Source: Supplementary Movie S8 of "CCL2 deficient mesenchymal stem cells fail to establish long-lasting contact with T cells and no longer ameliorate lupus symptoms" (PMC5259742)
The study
The authors test MSCs as a treatment in MRL.Fas lpr mice, which develop a lupus-like disease, and use time-lapse imaging in culture to study how MSCs and T cells meet, and whether chemokines made by the MSCs matter.

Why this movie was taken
It is one of two movies (S7 and S8) cited for the control condition, to be compared with MSCs in which a chemokine is knocked down. Bone marrow MSCs from mice (Balb/c; control, apparently negative siRNA) were labelled with CMTMR (red), and spleen T cells from MRL.Fas lpr mice with CFSE (green). They were mixed in one dish at about 1 MSC to 10 T cells, so they start close together. Single panel: phase contrast overlaid with red and green fluorescence. The green lines are software-drawn tracks, apparently of T cells; they are not a stain. One image every 2 min for 6 h, after 1 h in the chamber; clock at bottom left. Scale bar 30 µm.

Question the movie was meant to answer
How do T cells move around control MSCs, and do they make contact, how often and for how long?

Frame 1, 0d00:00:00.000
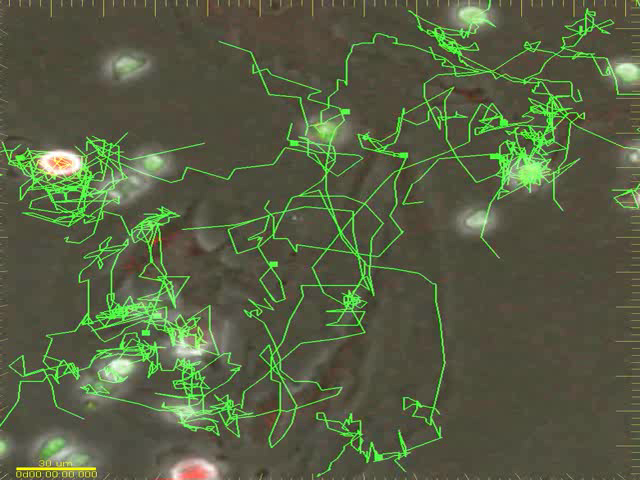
This culture pairs two cell types that normally interact through both secreted signals and touch. MSCs are adherent stromal cells that in other work restrain T cells with soluble mediators such as nitric oxide or prostaglandin E2, which act best at short range, so chemokines that draw T cells close could matter for suppression. T cells crawl by rapid actin-driven amoeboid movement, polarising toward chemokine and pausing where they adhere. Here the MSCs carry control siRNA, so their chemokine output should be intact, and the test is whether lupus-prone T cells approach, touch and stay.

At the start, the MSCs are in different states of attachment. Two strongly CMTMR-labelled cells are still rounded and phase-bright, while at least one in the middle appears well spread, a thin, elongated body with only faint, patchy CMTMR. The CFSE-labelled T cells, about 10 µm across, are scattered; several sit near the rounded MSC on the left or around the spread cell's margin, and a few are elongated, suggesting motility. Proximity alone does not establish contact. The tracks are already complete at time zero, so they probably show the whole recording: knots around the left rounded MSC suggest local confinement, and long runs suggest roaming, both still to be checked.

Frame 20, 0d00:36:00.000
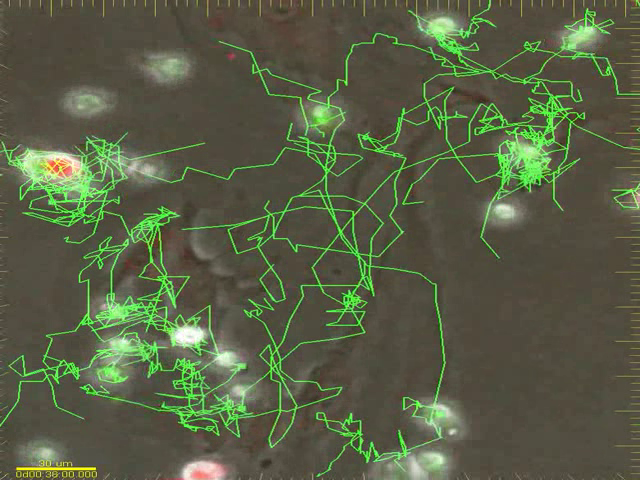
T cells have now begun to engage the rounded MSC on the left, moving around it rather than fixing at one spot. None is clearly pressed against it for roughly the first 20 min. By about 26 min, one CFSE-labelled cell abuts its outer side and another its upper edge; CFSE signal then remains against the MSC but shifts along its perimeter to 36 min. This supports the earlier suspicion that the track knot reflects local confinement. Weak, renewable adhesion, perhaps integrin-based, with continued actin-driven crawling could explain it, though overlap in projection does not prove membrane contact.

Attraction is not shown: a T cell above first wanders away, then turns back at roughly 2 µm/min and ends nearer without touching, as expected of either random search or a weak chemokine cue. Several T cells linger by the spread MSC's lower-left margin, while others enter near its lower-right side. The rounded MSC at the bottom shows no obvious partner, so engagement is uneven.

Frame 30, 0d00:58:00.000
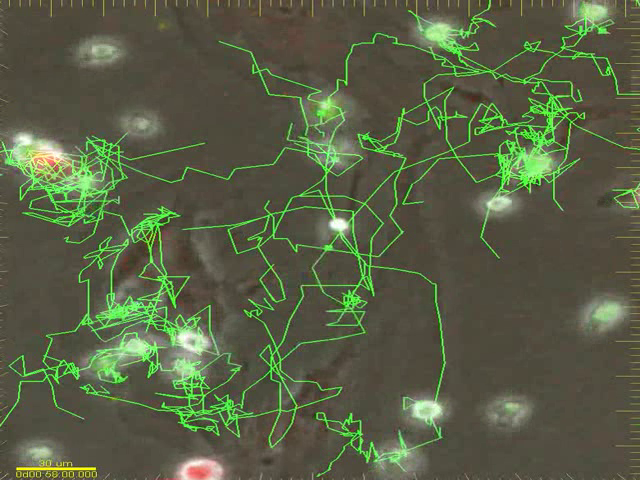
At least one T cell now appears to stay with the rounded left MSC while crawling over it. CFSE signal lies on the MSC's outer side at 36 to 44 min, at its opposite end by 52 min, then back along the upper edge and outer side by 58 min. If this is one cell, it covers the MSC's length in about 8 min, near 3 µm/min; cells swapping places could look similar. Adhesion that keeps forming and releasing as the cell crawls would explain contact without arrest. A second T cell lingers just below and reaches the MSC's edge by 58 min.

Another T cell, coming from the group below the spread MSC, crawls up past that MSC's inner side from about 42 min, covering some 75 µm by 58 min at roughly 5 to 9 µm/min with sharp turns and no lasting stop, while several neighbours remain at its margin. Retention therefore varies between cells. One T cell on the far right also stays confined with no obvious CMTMR-bright MSC beside it, so a knotted track alone cannot show MSC contact. The bottom rounded MSC still has no obvious partner.

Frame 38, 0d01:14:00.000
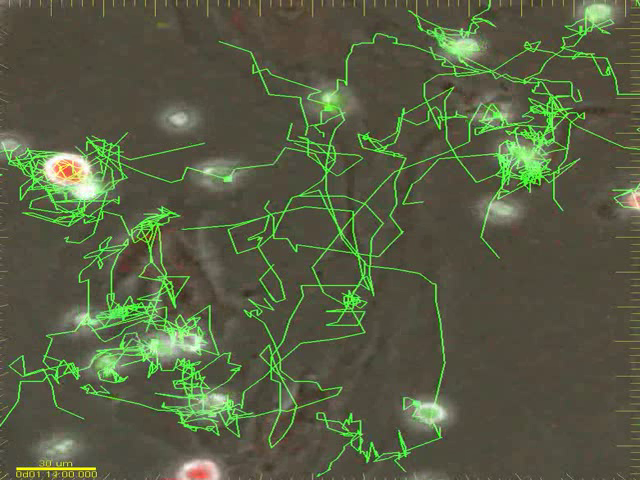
The rounded left MSC now shows contact that breaks and reforms. At 64 min a CFSE-labelled T cell lies at its inner end; by 66 to 68 min it sits a few micrometres off, and at 72 to 74 min a T cell again abuts the lower inner edge. If this is one cell, adhesion lapsed for only minutes, and weak adhesion or a local chemokine pool could bring it back. The MSC itself shifted several micrometres, so loose attachment may contribute.

Another T cell leaves the upper middle pair after about 66 min, elongates and travels some 35 µm toward this MSC at about 4 µm/min. That is the best candidate yet for attraction, though arrival is not shown. Against a general pull, the phase-bright T cell from the centre runs the opposite way, about 90 µm, with a fastest step near 14 µm/min, slowing near the confined right-hand T cell. Several T cells remain at the spread MSC's lower margin; the bottom MSC still has no partner.

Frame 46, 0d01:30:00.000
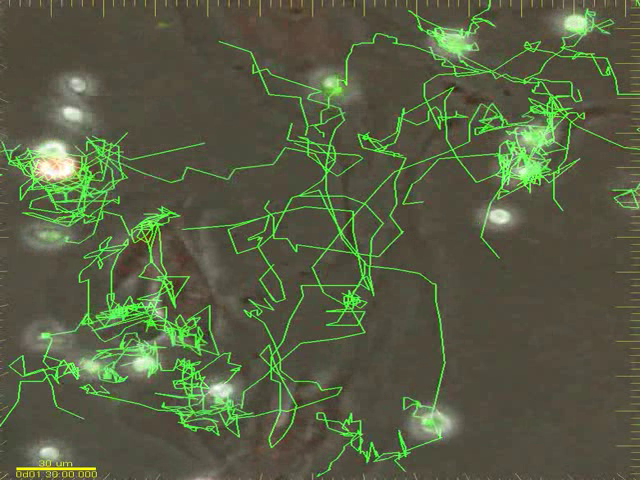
The rounded left MSC now gains and loses T-cell neighbours at the same time. The T cell from the upper middle pair keeps coming at roughly 4 µm/min, elongated, and reaches the MSC's inner side by about 84 to 88 min. That completes the candidate approach, after a run of some 60 µm. At 90 min a T cell is pressed on the MSC's upper edge and another sits just above; which is the newcomer is unclear, as earlier companions were shifting round the MSC. A phase-bright cell also travelled to lie above it, apparently without touching. Meanwhile a T cell appears about 25 µm below by 80 min, probably shed from the lower inner edge, and lingers there. Chemokine guidance fits the arrivals, but departure suggests any adhesion is reversible.

On the right, a second T cell joins the confined one by 80 min and stays, perhaps through T cell–T cell adhesion. The bottom MSC moves out of view, never visibly engaged.

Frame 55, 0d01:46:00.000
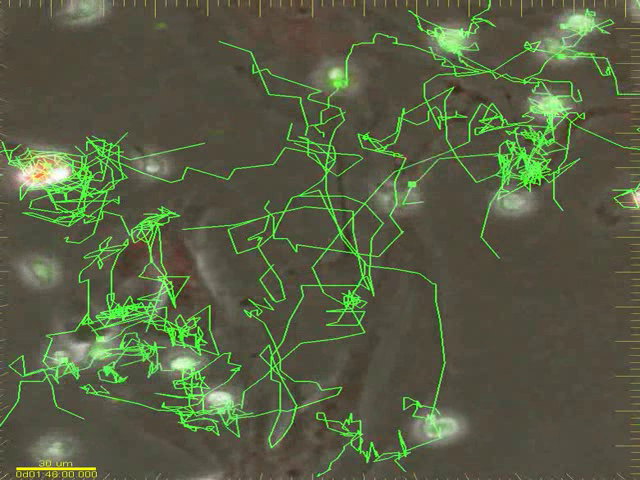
The rounded left MSC keeps a T cell at its surface while nearby cells disperse, so contact persists locally without a general pull inward. A cell lies on its upper edge at 90 min, its inner side at 92, and inner side again at 106; at least one T cell probably stays in contact throughout, crawling rather than arresting. By contrast, the two phase-bright cells above separate after about 92 min, one leaving upward and the other passing on the inner side. The T cell below drifts some 17 µm farther away.

The right-hand T-cell pair also breaks up: after about 96 min one runs roughly 50 µm toward the centre, fastest near 10 µm/min, so any T cell–T cell adhesion was temporary. CMTMR signal at the nearby border suggests an MSC just outside view, which could have influenced that confinement. T cells along the spread MSC's lower margin shift locally, one at only about 1 µm/min, consistent with adhesion slowing them.

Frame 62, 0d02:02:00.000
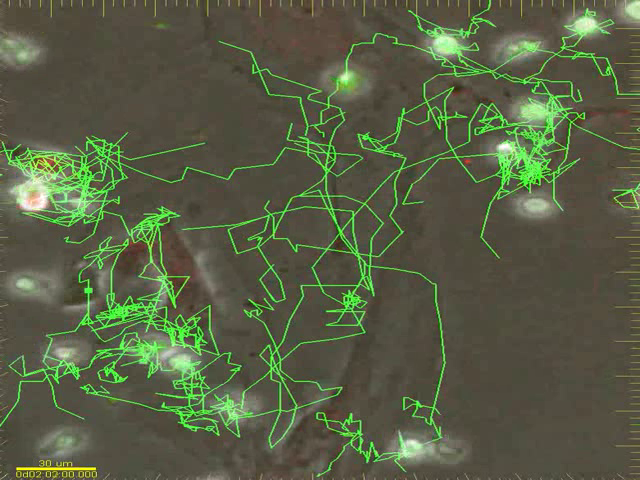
The left MSC now resolves into two CMTMR-labelled bodies. From about 108 min its single rounded form separates into a dim, flat patch that stays in place and a bright, rounded body, joined by a CMTMR-positive bridge until about 116 min and lying some 18 µm apart by 120 min. Two stacked MSCs may be coming apart as one spreads, or one MSC may have divided; no chromosomes are visible to decide. A T cell stays at the surface of the rounded body, apparently shifting to its outer side by 118 to 120 min.

T cells also leave and return. The phase-bright T cell last seen passing the inner side turns toward this MSC after about 110 min, covering some 30 µm at roughly 5 µm/min, then lingers near the lower inner side. Local chemokine could favour such returns. On the right, however, the T cell that ran toward the centre also turns back, touches the phase-bright T cell below the confined group at 112 to 114 min, and is near its former neighbour again by 118, so returning does not require a visible MSC.

Beside the spread MSC, a tracked cell moves up along its outer edge, turns phase-dark and slows to roughly 1 to 2 µm/min. Probably it is a T cell flattening as adhesion strengthens, perhaps partly under the MSC, but its CFSE is too faint to be sure.

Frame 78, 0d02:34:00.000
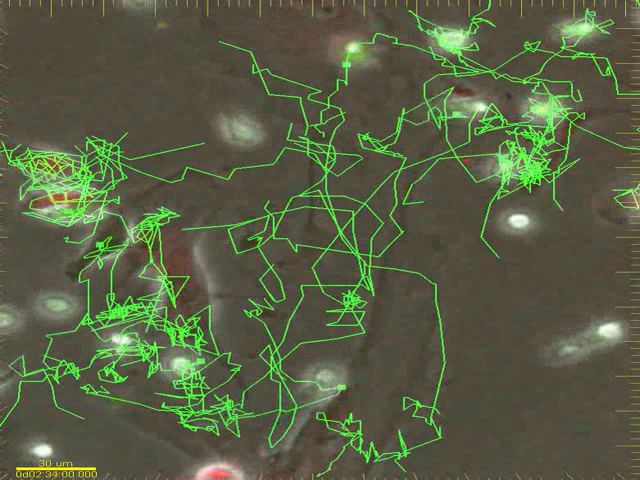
The second, rounded CMTMR-labelled body at the left is now spreading while a T cell stays with it. At 132 min it is still round and phase-bright; from 138 min the halo fades, and by 154 min CMTMR extends as a flatter strip beside the patch that was already flat, as when integrin adhesions and actin flatten a cell. CFSE shifts from the inner side to the lower edge, so contact appears to continue without arrest.

Beside the spread MSC, the phase-dark cell elongates and climbs some 20 µm from 130 to 144 min, at about 1.5 µm/min, then nearly stops at the MSC's upper corner. This fits stronger adhesion or crawling partly beneath the MSC, where lymphocytes turn phase-dark in other stromal cultures, but its identity remains uncertain.

Two T cells remain at the lower margin while another leaves after 138 min, at up to about 4 µm/min. By 154 min one of the two has shrunk to a small, very bright body with a tiny particle beside it; it may be injured or dying, so staying put need not mean it is held by the MSC. An apparent T-cell pair also travels over 70 µm, away from visible MSCs, so any pull is local. The bottom MSC reappears, rounded and without an obvious partner.

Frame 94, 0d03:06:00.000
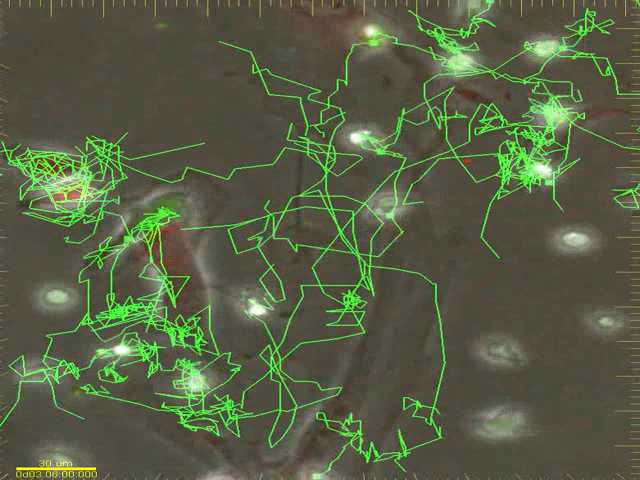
A T cell now appears to hand over from one MSC to the next. At 164 min CFSE lies at the lower inner edge of the left MSC; at 166 min it stretches across the gap, and by 168 to 170 min it is at the spread MSC's upper end, roughly 17 µm away, where it persists to 186 min as a broad, dim patch under a curved phase edge. The T cell has probably flattened or crawled partly beneath the MSC. The phase-dark cell lies alongside it from 168 min as a separate object, so two cells meet at this corner.

Two T cells stay within several micrometres at the spread MSC's lower margin, one of them the shrunken, very bright cell, for which lost motility explains the stay as well as adhesion does. Another travels about 40 µm toward the MSC's inner side, then from 170 min lingers just short of clear contact. A T cell descending nearby instead turns away, at about 6 µm/min, so proximity does not ensure capture.

On the right, thin CMTMR-positive strips now suggest flat MSC processes near the confined T cells, so my earlier use of that knot as an MSC-free comparison was too strong. One T cell nevertheless leaves such a strip, moving about 40 µm.

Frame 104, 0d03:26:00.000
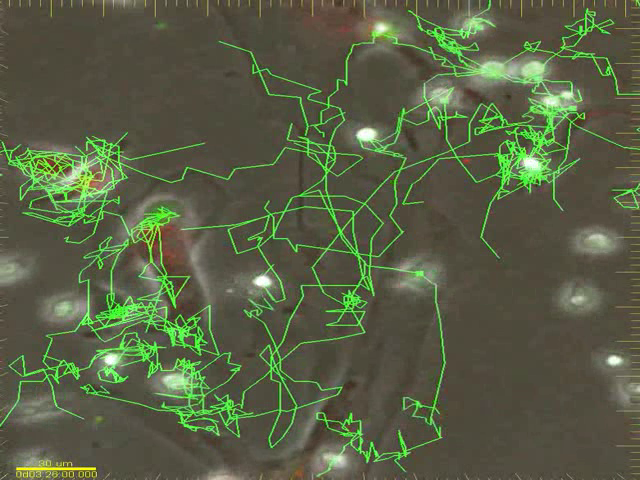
T-cell retention now looks most durable at the spread MSC, where CFSE stays under its upper phase edge throughout, making nearly 40 min if it is one cell. Meanwhile the phase-dark, tracked cell leaves that corner after about 190 min and moves down the outer margin at roughly 1.5 µm/min. Two T cells probably met there, one leaving and one held by adhesion or crawling under the MSC. The lower-margin pair shifts only several micrometres, while the inner-side T cell drifts up and remains unattached.

Elsewhere T cells roam. One climbs from the centre, meets a phase-bright T cell around 194 to 196 min, then leaves within minutes. Another runs some 80 µm at about 4 to 5 µm/min without stopping at a CMTMR-bright MSC. At upper right, two T cells converge to about 15 µm apart near a CMTMR strip, while the confined ones stay. Local chemokine could explain this clustering, but so could T-cell encounters. The left MSC remains flattened, with CFSE overlap but contact hard to resolve.

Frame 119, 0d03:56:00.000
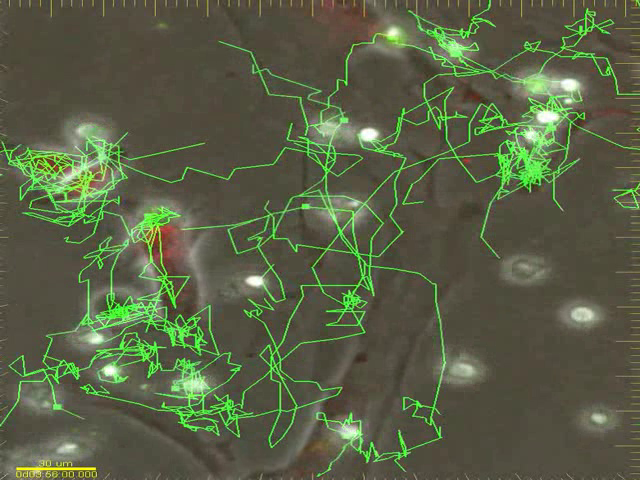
T-cell encounters now range from minutes-long visits to prolonged retention. One T cell runs about 40 µm from the centre, reaches the spread MSC's inner edge at about 226 min, then backs away at roughly 6 µm/min. Approach without firm adhesion is as compatible with random search as with weak chemokine guidance. By contrast, CFSE stays at this MSC's upper end throughout, sliding a few micrometres outward at 214 to 222 min and back by 236, so likely contact there passes an hour. The phase-dark cell on the outer margin nearly stalls from about 210 min, as if adhesion had strengthened, and another T cell closes in on the lower margin.

Of two T cells entering from above, one reaches the left MSC's upper outer edge at 222 min, apparently crosses over it, and a T cell emerges at the inner end by 228, near 6 µm/min; one lifts just above by 232 and is back on the upper edge by 234 to 236. The other joins a stationary T cell instead.

At upper right, several T cells gather within about 20 µm, yet one visitor touches this group around 216 min and leaves within 4 min, running some 90 µm. Any local cue retains only some cells.

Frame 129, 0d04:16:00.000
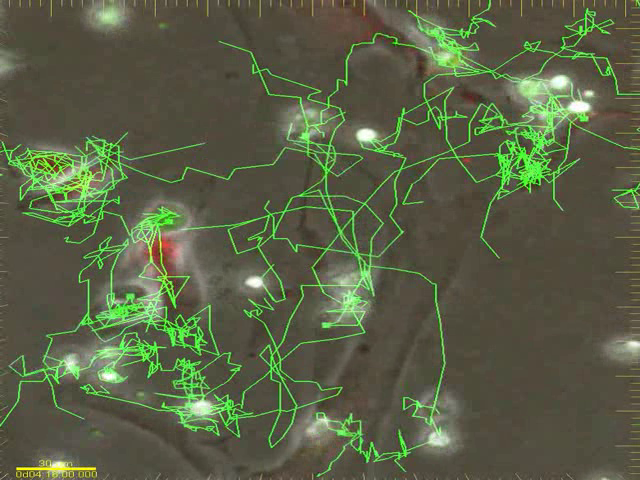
T cells again sort into retained and passing cells, so engagement with control MSCs is selective rather than a general inward pull. At the spread MSC, dim CFSE stays under the curved upper edge through 256 min. If this is one T cell, it has stayed nearly 90 min, through firm adhesion or by lying partly beneath the MSC. The MSC's CMTMR is now concentrated just below it, nearly twice as bright as an hour earlier at about 244 min, so the body is probably thickening or gathering there. The phase-dark cell on the outer margin barely moves.

The left MSC holds its visitor only for some 20 min: the T cell on its upper edge apparently detaches after about 242 min and travels roughly 75 µm in 14 min. Another T cell passes above it, then turns back untouched.

In the centre, one T cell leaves its stationary neighbour and follows nearly the same route as another, ending beside it. Contact guidance along a faint, flat process could explain this, as could chance. That stationary neighbour is compact, very bright and has drifted below 0.5 µm/min since about 200 min, away from any CMTMR-bright body. At upper right, a T cell shifts about 8 µm by 238 min to sit beside others near the CMTMR strip, while a similarly compact, bright cell there sheds a small particle. Isolated T cells die spontaneously in culture (PMC3013115), so some immobile cells may be dying rather than retained.

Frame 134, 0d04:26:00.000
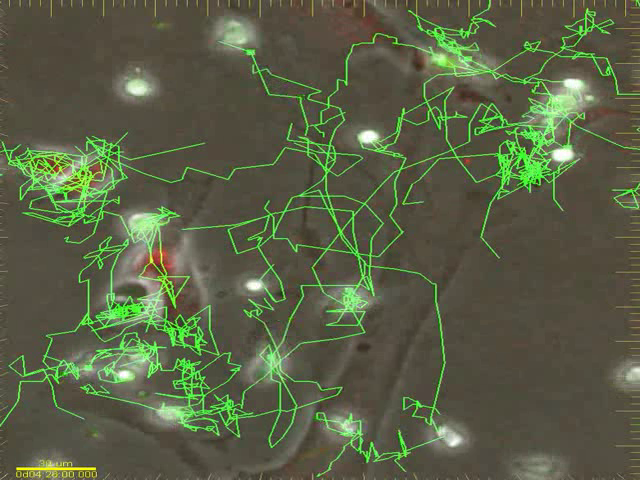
The long-retained T cell at the spread MSC now changes state without letting go. Until about 258 min its CFSE is dim and broad under the curved phase edge. From 260 min it brightens, shifts roughly 8 µm toward the MSC's outer side, and by 266 min is compact and phase-bright, still abutting the MSC. Meanwhile the MSC's CMTMR-bright body has begun to draw back from it, by about 10 µm since 250 min, toward the lower end. The T cell has probably rounded up as the MSC withdrew from above it, or crawled out as adhesion loosened; either supports my flattened-or-underneath reading. If it is one cell, contact has lasted nearly 100 min. The phase-dark cell on the outer margin stays put.

T cell–T cell encounters dissolve faster. The central pair splits by 260 min, one cell crawling nearly 40 µm before slowing in open space, and a bottom pair separates similarly. Another T cell runs over 40 µm away from the MSCs, at up to 9 µm/min, while one descends toward them without touching. At upper right, the group rearranges but stays near the CMTMR strip, so retention remains local.

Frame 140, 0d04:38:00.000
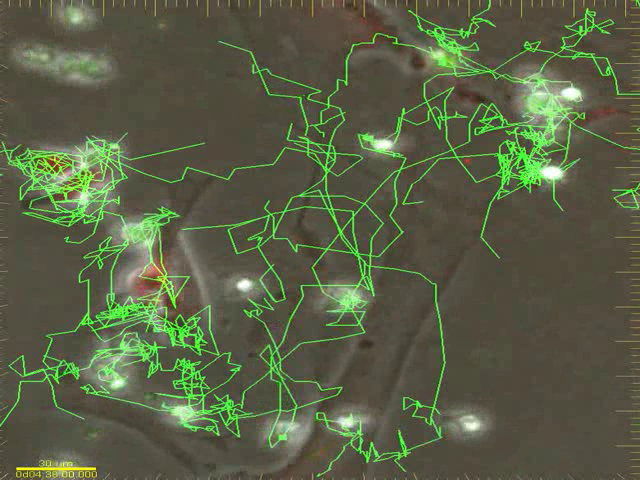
The spread MSC's CMTMR-bright body keeps withdrawing, about 10 µm farther from its upper end by 278 min at under 1 µm/min, leaving only a thin process up to the long-retained T cell. The T cell does not follow: it stays at the upper end, shifting several micrometres outward, so likely contact, now mainly with the process, reaches about 110 min. The dark oval on the outer margin fades as the body arrives there, so my phase-dark "T cell" may partly have been a gap or fold in the MSC.

The left MSC regains T-cell contact. One T cell descends about 30 µm toward it, at roughly 2.5 µm/min until 274 min and then near 6 µm/min, reaching its upper inner edge by 276 to 278 min. Local chemokine could speed the final approach, as could an ordinary burst of crawling. Other phase-bright spots appear on the MSC's outer end at 270 min, its upper edge at 272 and its lower inner edge by 278, suggesting a second T cell circulating over it. Yet two T cells converge some 50 µm above instead.

Another T cell travels some 30 µm or more, then slows from 274 min beside a flat cell border. The upper-right group remains confined.

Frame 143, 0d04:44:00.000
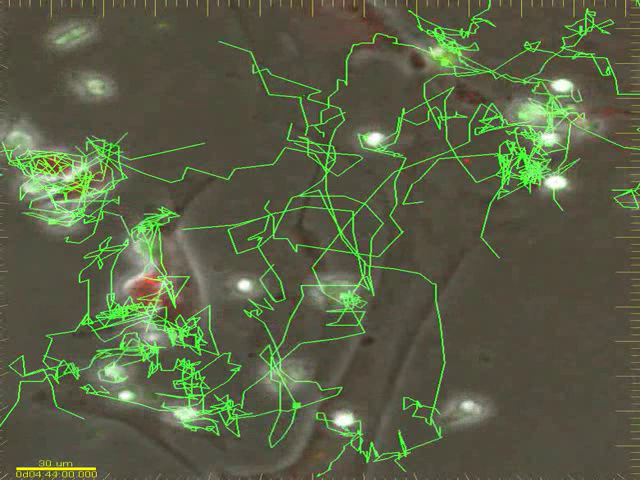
T cells continue both to circulate over the left MSC and to reach it from outside. The T cell at its lower inner edge rounds up brightly at 280 min, then is no longer there. Signal instead shows along the lower edge at 282 and on the outer side at 284, as if one cell crawled round, though overlapping cells could look similar. Meanwhile the pair above comes together at 280 min, then separates, and one T cell apparently runs about 30 µm in 4 min to the MSC's upper outer edge. This fast approach fits a local chemokine cue, but its partner stays away.

At the spread MSC, the long-retained T cell is compact until 282 min, while the CMTMR-bright body, still receding, rounds up below it. By 284 the T cell's CFSE is dimmer and drawn out along the process toward that body, as if it now follows its host after a delay. Likely contact approaches two hours, so its earlier rounding was not release.

The T cell slowed beside the flat border leaves after 280 min, covering over 30 µm. The upper-right group rearranges but stays put.

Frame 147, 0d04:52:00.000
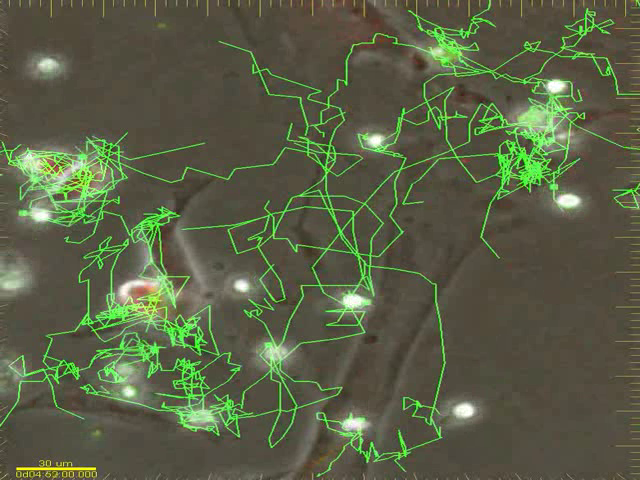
The long-retained T cell at the spread MSC now follows its host's withdrawn body. By 286 min its CFSE is compact, just above the CMTMR-bright body; at 288 min CFSE lies along the body's inner side, and from 290 min nothing remains at the upper end. It probably crawled onto or beneath the body, extending contact to about two hours, but unseen detachment is possible. The MSC body, some 25 µm from where it lay at 244 min, becomes more phase-bright and rounds, consistent with contraction that began before the T cell moved.

The left MSC gains another visitor: a T cell descends at about 5 µm/min and apparently reaches its upper edge by 290 min. This fits local attraction or chance. The earlier fast arrival is gone from the outer edge by 286 min, so it either left or moved over the MSC. Another T cell passes along the lower edge and ends compact at the outer side, perhaps just detached.

At upper right, one T cell apparently leaves by 286 min at roughly 10 µm/min, while others remain, so this retention is reversible too.

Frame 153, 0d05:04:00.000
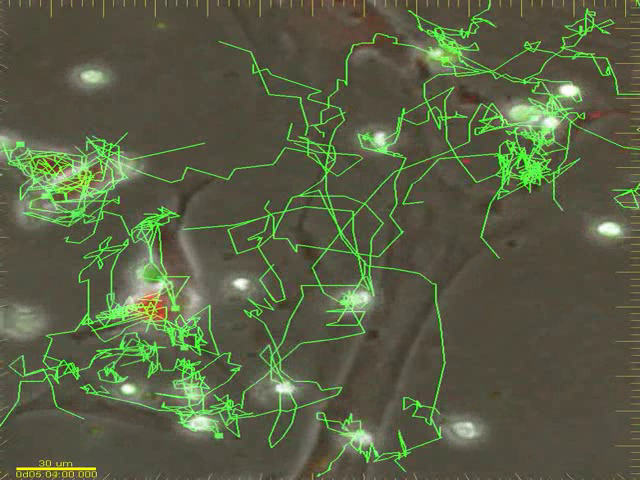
The long-retained T cell reappears at the spread MSC, so its disappearance was probably a passage over or beneath the MSC body rather than detachment. CFSE returns on the upper shoulder of the body by 294 min, stays broad and phase-dark to about 302 min, then gathers into a compact disc abutting the body's upper edge at 304 min. If it is one cell, contact now reaches about 135 min. Meanwhile the MSC body loses its bright rounded rim and its CMTMR signal becomes exposed, so the rounding was brief, perhaps cortical contraction or the T cell deforming it.

The left MSC keeps exchanging positions with its visitors: the T cell compact at its outer side returns to the lower edge by 294 min, so it had not left. Others appear at the upper inner edge and outer end.

Chemokine reach still looks limited. One T cell drifts past above this MSC at about 1.5 µm/min, while another leaves the upper-right group at similar speed and at least three remain.

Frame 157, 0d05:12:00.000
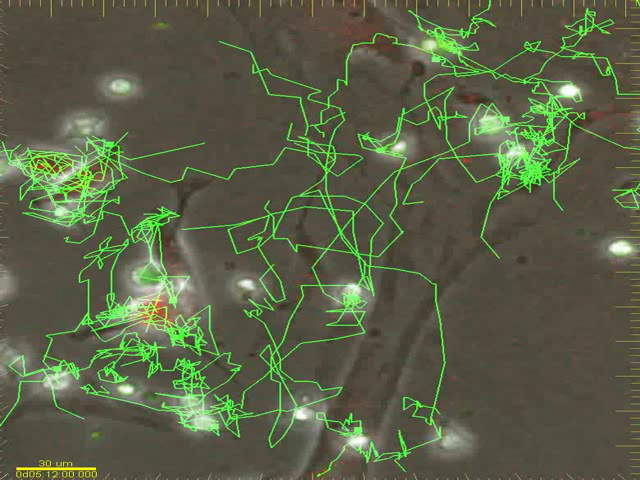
The T cells at the two MSCs now behave differently: one is held in place while others circulate and let go. At the spread MSC, the CFSE-labelled T cell hardly moves against the upper edge of the body, extending likely contact to nearly 145 min. It is less mobile than during its passage over or under the body, so adhesion may have strengthened again; whether a synapse-like junction forms is not visible.

At the left MSC, a T cell appears on the upper edge by 306 min, moves outward along it after 308, and by 312 lies just above with a possible narrow gap, suggesting detachment. Another remains by the lower edge, shifting some 10 µm inward, so contact continues without arrest.

A T cell also crawls about 35 µm, at roughly 4 µm/min, toward the spread MSC's lower outer margin, by local attraction or chance. At upper right, two neighbours separate by several micrometres and shift roughly 10 and 20 µm, yet stay near the CMTMR strips, so retention there does not require lasting T cell–T cell adhesion.

